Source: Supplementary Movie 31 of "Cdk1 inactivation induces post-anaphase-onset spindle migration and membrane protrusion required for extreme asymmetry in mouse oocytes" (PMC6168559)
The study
The authors film live, denuded mouse oocytes through meiosis I at high time resolution, following the spindle, chromosomes and cell outline around anaphase and division, and test how cell-cycle regulators and actin affect them.

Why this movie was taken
It shows one untreated oocyte whose spindle lies near the cortex at anaphase-onset but is not perpendicular to it (long axis 10° or more off the perpendicular). It belongs to a set comparing different spindle positions and orientations. Green is SiR-Tubulin (microtubules, spindle); red is H2B-RFP (chromosomes). These are maximum projections of a confocal stack (about 50 µm deep, 3.5 µm steps) merged with brightfield, which shows the whole oocyte. Single panel. One frame every 5 min; the printed clock is hours:minutes relative to anaphase-onset, from -00:30 to 02:10. No scale bar is evident in the frames supplied.

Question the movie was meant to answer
When a spindle in this orientation goes through anaphase, how do the spindle and cell surface behave, and where, when and how does the cell divide?

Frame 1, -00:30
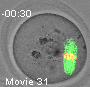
This cell is a mouse oocyte in late meiosis I, a large cell inside its zona pellucida that must discard half its homologous chromosomes into a tiny polar body while keeping nearly all its cytoplasm. Its spindle has no centrioles; in other work, many microtubule-organizing centres build the barrel, and actin carries it from the centre to the cortex. Anaphase begins when APC/C activity destroys securin and cyclin B1, which frees separase to cut cohesin along the chromosome arms and lowers Cdk1 activity. The cortex near the chromosomes normally becomes actin-rich, and a RhoA-driven actomyosin ring then pinches off the polar body. Usually one pole faces the cortex, so the experiment asks how the cell copes when the spindle is tilted.

Thirty minutes before anaphase, the oocyte is in metaphase I. SiR-Tubulin marks a complete barrel about half the cell's diameter long, and the H2B-labelled chromosomes form a band across its middle, still unseparated. The spindle has already left the centre, but it lies side-on, its long axis running closer to parallel with the nearest cortex than perpendicular, with one pole nearer the surface than the other. The projection hides any tilt in depth. The cell outline is smooth and round, with no bulge or furrow, so cortical contraction has not visibly begun.

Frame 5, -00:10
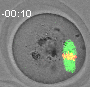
The oocyte is still in metaphase I ten minutes before anaphase-onset: the H2B-labelled chromosomes remain one unsplit band at the spindle equator, so the bivalents are still held together, presumably because arm cohesin remains largely intact. APC/C may already be lowering securin and cyclin B1, but no marker here reports that.

The spindle itself is being remodelled. Its SiR-Tubulin barrel has shortened by just under a tenth, mostly in the last ten minutes, without a clear change in width at either pole. Falling Cdk1 activity and changing motor balance could probably compact the microtubule array, but a slight tilt in depth would also make it look shorter in projection. The spindle has turned only a few degrees in the image plane, so it remains largely side-on, with the same pole nearer the surface.

The cell outline stays smooth, with no bulge or furrow. A nearby tilted metaphase spindle has therefore not yet triggered visible cortical deformation.

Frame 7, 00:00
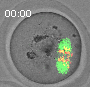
The oocyte has entered anaphase I: separase has presumably cut enough arm cohesin to free the homologs. The H2B-labelled chromosomes were still one band at -00:05 and now form two separating masses, so the split took under five minutes, suggesting a switch-like release. Scattered chromosomes still bridge the gap on the cortex-facing side. They may be late-separating homologs, or simply early anaphase overlapping in projection.

The spindle has lengthened by about a tenth, undoing the earlier shortening, while SiR-Tubulin has thinned between the chromosome masses. Sliding of antiparallel microtubules probably drives the elongation, as kinetochore fibres carry the homologs poleward. The spindle has also turned roughly ten degrees in the image plane while the cytoplasmic granules kept their arrangement, so it moved within the cell. It remains side-on, not perpendicular.

The cortex alongside the midzone looks slightly flatter. This could be early cortical tension or a shape fluctuation; no furrow or bulge is visible.

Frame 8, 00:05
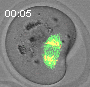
The oocyte has begun cytokinesis from one side. Within five minutes the cortex facing the spindle midzone folded into a deep furrow, while the opposite surface stayed round. The slight flattening at anaphase-onset was therefore probably early contraction. A side-on midzone lies close to only one stretch of cortex, so centralspindlin and Ect2 there may activate RhoA and actomyosin locally; none of these is labelled.

The inward-moving cortex and spindle kept a similar gap between them, so the spindle has shifted deeper into the cell. Furrow-driven cytoplasmic flow could have pushed it, since granules moved too, although the whole oocyte also shifted within its zona. The spindle turned only a few degrees and remains side-on.

The H2B-labelled masses are now nearly twice as far apart and closer to their poles, without clear spindle lengthening, so anaphase A dominates this interval. The scattered chromosomes have largely joined their masses, arguing against persistent laggards. SiR-Tubulin now fills the midzone, consistent with central-spindle assembly.

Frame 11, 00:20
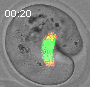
The oocyte keeps dividing from one side, and its furrow has now reached the spindle. The fold advanced steadily while the opposite cortex stayed round, and it closed the earlier gap because it moved inward faster than the spindle retreated. The spindle now bows slightly away from the fold, suggesting that the furrow, or cytoplasm ahead of it, pushes on the midzone. On either side the cortex swells into two broad lobes. Granules travelled outward into one lobe, so cytoplasm probably flows there as the furrow contracts. The spindle remains side-on, with no rotation toward the perpendicular.

The H2B-labelled masses separated by over half again, slowing late, yet overall spindle length hardly changed. Chromosomes now cap both ends and little SiR-Tubulin lies beyond them, so anaphase A has largely finished, probably as polar microtubules depolymerized. Tubulin has condensed between them into a narrower, denser array, consistent with PRC1-type bundling of the central spindle, which could sustain RhoA signalling at the furrow.

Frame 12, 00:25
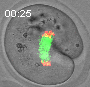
The oocyte's one-sided furrow is pushing deeper while the spindle retreats ahead of it. The fold's tip and the midzone moved inward by similar amounts and stayed in close apposition, while the opposite cortex stayed round. Granules beyond the spindle shifted the same way, so the furrow probably displaces spindle and cytoplasm together. The spindle has not turned, so it is moving sideways toward the cell's middle rather than rotating.

At the furrow mouth, the two lobes have drawn together, narrowing the cleft. Granules in one lobe moved outward and toward the cleft, which supports continued cytoplasmic flow into it, probably driven by unlabelled actomyosin contraction.

The H2B-labelled masses separated by less than a tenth more, with a barely measurable gain in overall length, so segregation has slowed to a modest late elongation. The SiR-Tubulin array narrowed slightly, perhaps through further bundling or furrow pressure. The furrow now points between the two chromosome sets, toward a division far more equal than normal polar body extrusion, though it is still incomplete.

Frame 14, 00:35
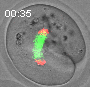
The oocyte is still cutting from one side, and its spindle has been carried farther from the furrowing cortex, faster in the second five minutes. Both H2B-labelled masses moved with it, so the whole apparatus translated without rotating, while the midzone bowed more strongly away from the furrow. That supports a push concentrated at the middle. Chromosome separation barely increased, so segregation has almost stopped.

Cytoplasm is circulating around the pole inside the larger lobe. Granules behind the spindle moved toward that pole, while those on the furrow side streamed outward and toward the cleft as the lobe swelled. Cortical contraction and spindle displacement probably drive this flow together.

The lobes now press together along the cleft, and the sharp part of its membrane ends short of the spindle. Beyond that end, a blurred edge, dark on one lobe's side and bright on the other's, runs on to the midzone and has moved inward with it. It is probably the furrow continuing above or below the focal plane, so the fold may still reach the spindle although its tip is no longer sharp. The opposite cortex has not furrowed, so the cell remains undivided.

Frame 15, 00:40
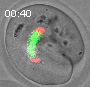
The oocyte's spindle makes its largest five-minute move so far toward the opposite cortex, while the sharply focused end of the first cleft barely advances. The gap between that end and the midzone widens, which alone would suggest a stalled furrow. The blurred dark-bright edge beyond it, however, still reaches the midzone and has moved inward with it. The furrow has therefore probably advanced out of the focal plane, over or under the spindle, as a half-ring would. In mouse anaphase II, RhoA forms such a hemi-ring beside the central spindle [PMC8448345]. The spindle could be pushed by this fold, carried by the cytoplasm ahead of it, or both.

The flow forms a loop around the pole in the larger lobe: granules behind the spindle moved toward that pole, those beyond it crossed into the lobe, and some inside the lobe drifted toward the cleft. The midzone moved farthest and the SiR-Tubulin array bent more, so the force still acts mainly at its middle.

The H2B-labelled masses did not separate further, so segregation has stopped. The spindle turned only a few degrees, and the cell remains undivided.

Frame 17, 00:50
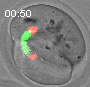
The oocyte has started furrowing at its second side, at the cortex the displaced spindle is approaching. That cortex first flattened at 00:45 while a clear gap still separated it from the midzone, then folded into a notch beside the midzone. Indentation before visible contact fits a signal from the central spindle, such as centralspindlin-Ect2 activating RhoA. The blurred edge that has followed the midzone from the first cleft now meets this cortex at the notch, so the first furrow may equally have spread around the cell out of focus and emerged here. None of these factors is labelled.

The midzone moved farther than either chromosome mass, so the SiR-Tubulin array is now sharply bent. The H2B masses lie about a tenth closer together, probably through bending rather than reversed segregation. A narrow gap in tubulin on the inner side of the bend may be pinching or an early midbody-like zone.

Granules kept circulating around the pole into the larger lobe, so cytoplasmic flow may still help carry the spindle. With the first cleft still present and furrows on both sides of the midzone, the oocyte is heading toward a fairly equal division.

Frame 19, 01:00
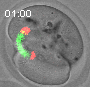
The oocyte is deepening its second furrow while the spindle, for the first time, turns appreciably within the cell. The notch has become a concave fold against the midzone, with a rounded lobe on either side. The spindle's drift toward this cortex has almost stopped, and the furrow may be catching the midzone.

The H2B-labelled mass in the larger lobe moved toward the cortex while the other lagged, turning the axis by roughly 15 degrees, mostly in the first five minutes. Granules behind the leading mass moved the opposite way, so circulating cytoplasm probably swings that pole around an increasingly held midzone. The spacing of the masses hardly changed, so this is not renewed segregation.

SiR-Tubulin is somewhat narrower and sparser, consistent with central-spindle compaction or disassembly. The earlier gap has not become a distinct pinch, which weakens the midbody interpretation.

The first cleft persists. A faint curved line now runs across the cell from its mouth toward the region of the notch, passing just beyond the lagging chromosomes. It is probably the out-of-focus border of one lobe overlapping the other in depth. The furrows may therefore be joining around the cell, but complete separation cannot yet be established.

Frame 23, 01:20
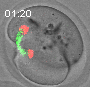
The oocyte is settling into slow late cytokinesis: its second furrow sharpens against the central spindle while the bulk flow subsides. The lobe holding the leading chromosomes has rounded outward, making the notch more angular, but its inner edge has barely advanced. Most granules scarcely moved over 20 minutes; only those behind the leading H2B-labelled mass kept drifting slightly along the earlier loop. The spindle's swing has stopped as well, as expected if flow was turning it.

The SiR-Tubulin array has thinned by roughly a quarter to a third, first beside the notch by 01:05-01:10, and gradually thereafter. Local furrow pressure could compact the bundles, while loss of outer microtubules would also thin them. There is still no discrete midbody. The H2B masses lie slightly closer together and look fuller, perhaps through early chromatin relaxation or a change in viewing angle.

The first cleft persists. The faint line across the cell remains, and a second border now arches from the notch into the lobe holding the leading chromosomes. Between them the two lobes probably overlap in depth, so the plane between them is oblique. The lagging chromosomes lie within this overlap, so which daughter will receive them is not yet clear.

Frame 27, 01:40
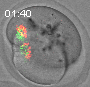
The oocyte is dismantling its central spindle as the two lobes settle against each other. SiR-Tubulin bundles changed little at first, thinned beside the notch by 01:30, broke into a sparse strand by 01:35 and were gone there by 01:40. Losing the midzone marks the end of anaphase and probably removes the signal sustaining local RhoA.

The notch became shallow over the same period. Furrow relaxation is possible, but the border arching from the notch became clearer and now bulges farther into the neighbouring lobe, so one lobe may simply be rounding up and filling the notch. Daughters also flatten together after division when a central spindle splits the oocyte equally (Supplementary Movie 32).

The two H2B-labelled masses drew closer by roughly 15% and spread into looser groups. Similar approach occurs in oocytes that divide successfully in this study, so it does not itself indicate failure. SiR-Tubulin now surrounds and overlaps each group, suggesting chromosome-driven microtubule assembly toward meiosis II as Cdk1 activity rises again.

No midbody is seen, and both groups lie in or beside the region where the lobes overlap. This view therefore cannot distinguish failed cytokinesis from an oblique division running between them.

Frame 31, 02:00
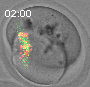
The oocyte is building meiosis II microtubules around both chromosome sets, and in projection they form one continuous array. SiR-Tubulin bridged the gap between the two groups by 01:45 and was continuous by 01:50, when the array had become longer than the metaphase I spindle and extended past the chromosomes at one end. This is probably new assembly rather than recovery of the anaphase midzone: rising Cdk1 activity and Ran-GTP around chromatin would favour new microtubules, while kinesin-5 and dynein could align and merge neighbouring arrays. Two separate spindles lying end to end or at different depths would look similar.

The H2B-labelled chromosomes no longer form two clear masses. They spread along the array by 01:55, and at 02:00 the leading set has moved back from its end of the array while others cluster near the middle. This could be early congression, although no metaphase plate has formed.

The first cleft persists, and the border arching from the shallow second notch meets the array near the leading chromosomes. The array crosses that border in projection, passing above, below or through it. Whether both sets share one cytoplasm therefore remains undecided: failed cytokinesis and an oblique division elsewhere in depth both fit.

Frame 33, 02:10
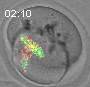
The oocyte's microtubules have reorganized into two unequal parts. By 02:05 SiR-Tubulin had thickened on the array's inner side, and by 02:10 this had become a dense body tapered at both ends, nearly as long as the metaphase I spindle and pointing toward the cell's middle. A sparser cluster lies apart from it, with a clear gap in tubulin between them. H2B-labelled chromosomes lie along both parts and in the gap, without a metaphase plate. This could be two meiosis II spindles overlapping in projection, or one multipolar spindle whose poles might still cluster.

The end nearest the leading chromosomes withdrew steadily from its lobe and brought them along. A border from the second notch now arches around that end and continues toward the inner end of the first cleft, with granules along it, so one lobe appears as a nearly closed rounded body. The other wraps around it as a crescent, and the faint line across the cell shows that the two probably overlap in depth. Both chromosome sets project into this overlap, so neither can be assigned to one lobe. The side-on spindle thus led to two-sided, roughly equal furrowing and no small polar body, but whether the chromosomes were divided between the two halves cannot be read here.

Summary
A mouse oocyte in meiosis I separates its homologs on an acentrosomal spindle and normally discards one set into a small polar body. In other work the anaphase spindle moves pole-first into the membrane, which protrudes around it [PMC7341875]. Here the spindle stayed largely side-on from -00:30, and the homologs split between -00:05 and 00:00. By 00:05 the cortex facing the midzone had folded inward, probably through local, unlabelled RhoA and actomyosin. The H2B masses moved to the spindle ends by about 00:20. The furrow met the spindle, which bowed and travelled to the opposite cortex with circulating cytoplasm; the sharp end of the cleft lagged after 00:35, but a blurred edge of the fold kept following the midzone. At the opposite cortex a second notch formed by 00:50. The spindle swung about 15 degrees by 01:00, and its midzone thinned by 01:20 and was lost by 01:40 as the notch became shallow. New microtubules then formed around both chromosome sets, and by 02:10 they made a dense array and a smaller, separate cluster, both in the region where the two lobes overlap.

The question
The movie answers partly. Furrowing onset is clear: it began from one side, beside the midzone, within five minutes of anaphase-onset (00:00-00:05). The spindle did not rotate to the perpendicular; it moved away from the first furrow and bowed (00:20-00:50), and the opposite cortex furrowed when the midzone approached (00:45-00:50). The cell surface formed two large lobes rather than a small polar body bulge, so the division plane was roughly equal. By contrast, the study's example of a near-perpendicular cortical spindle (Supplementary Movie 30) protruded and made a small polar body. Completion is unclear. By 02:10 a nearly closed border outlines one lobe against the other, suggesting a partition, but the lobes overlap in depth and both chromosome sets project into the overlap. One oocyte also cannot establish that orientation caused this outcome.

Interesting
1. The second notch appeared only as the displaced midzone approached, with a gap still visible, yet a blurred edge from the first furrow reached the same place. The central spindle may have induced it at a distance, or a half-ring may have spread around the cell out of focus. Confidence is moderate that the furrows are continuous and low on the cause. Imaging active RhoA, Ect2 and membrane in three dimensions while moving or severing the midzone would distinguish these.

2. Spindle translation and bowing accompanied granules circulating into the larger lobe. The advancing fold may push the midzone, or furrow-driven flow may carry it; the greatest displacement at the midzone fits a force acting there. Confidence is moderate. Faster imaging with flow tracking, plus local inhibition of myosin, would test it.

3. After the midzone was lost, the two chromosome sets came together in projection and their microtubules first looked continuous, then divided into two parts. Either both sets share one cell, risking a diploid egg with an abnormal meiosis II spindle, or two daughters lie partly over each other with a spindle in each. Confidence is low for either outcome. A membrane dye in three dimensions, kinetochore counts and longer imaging would resolve this.

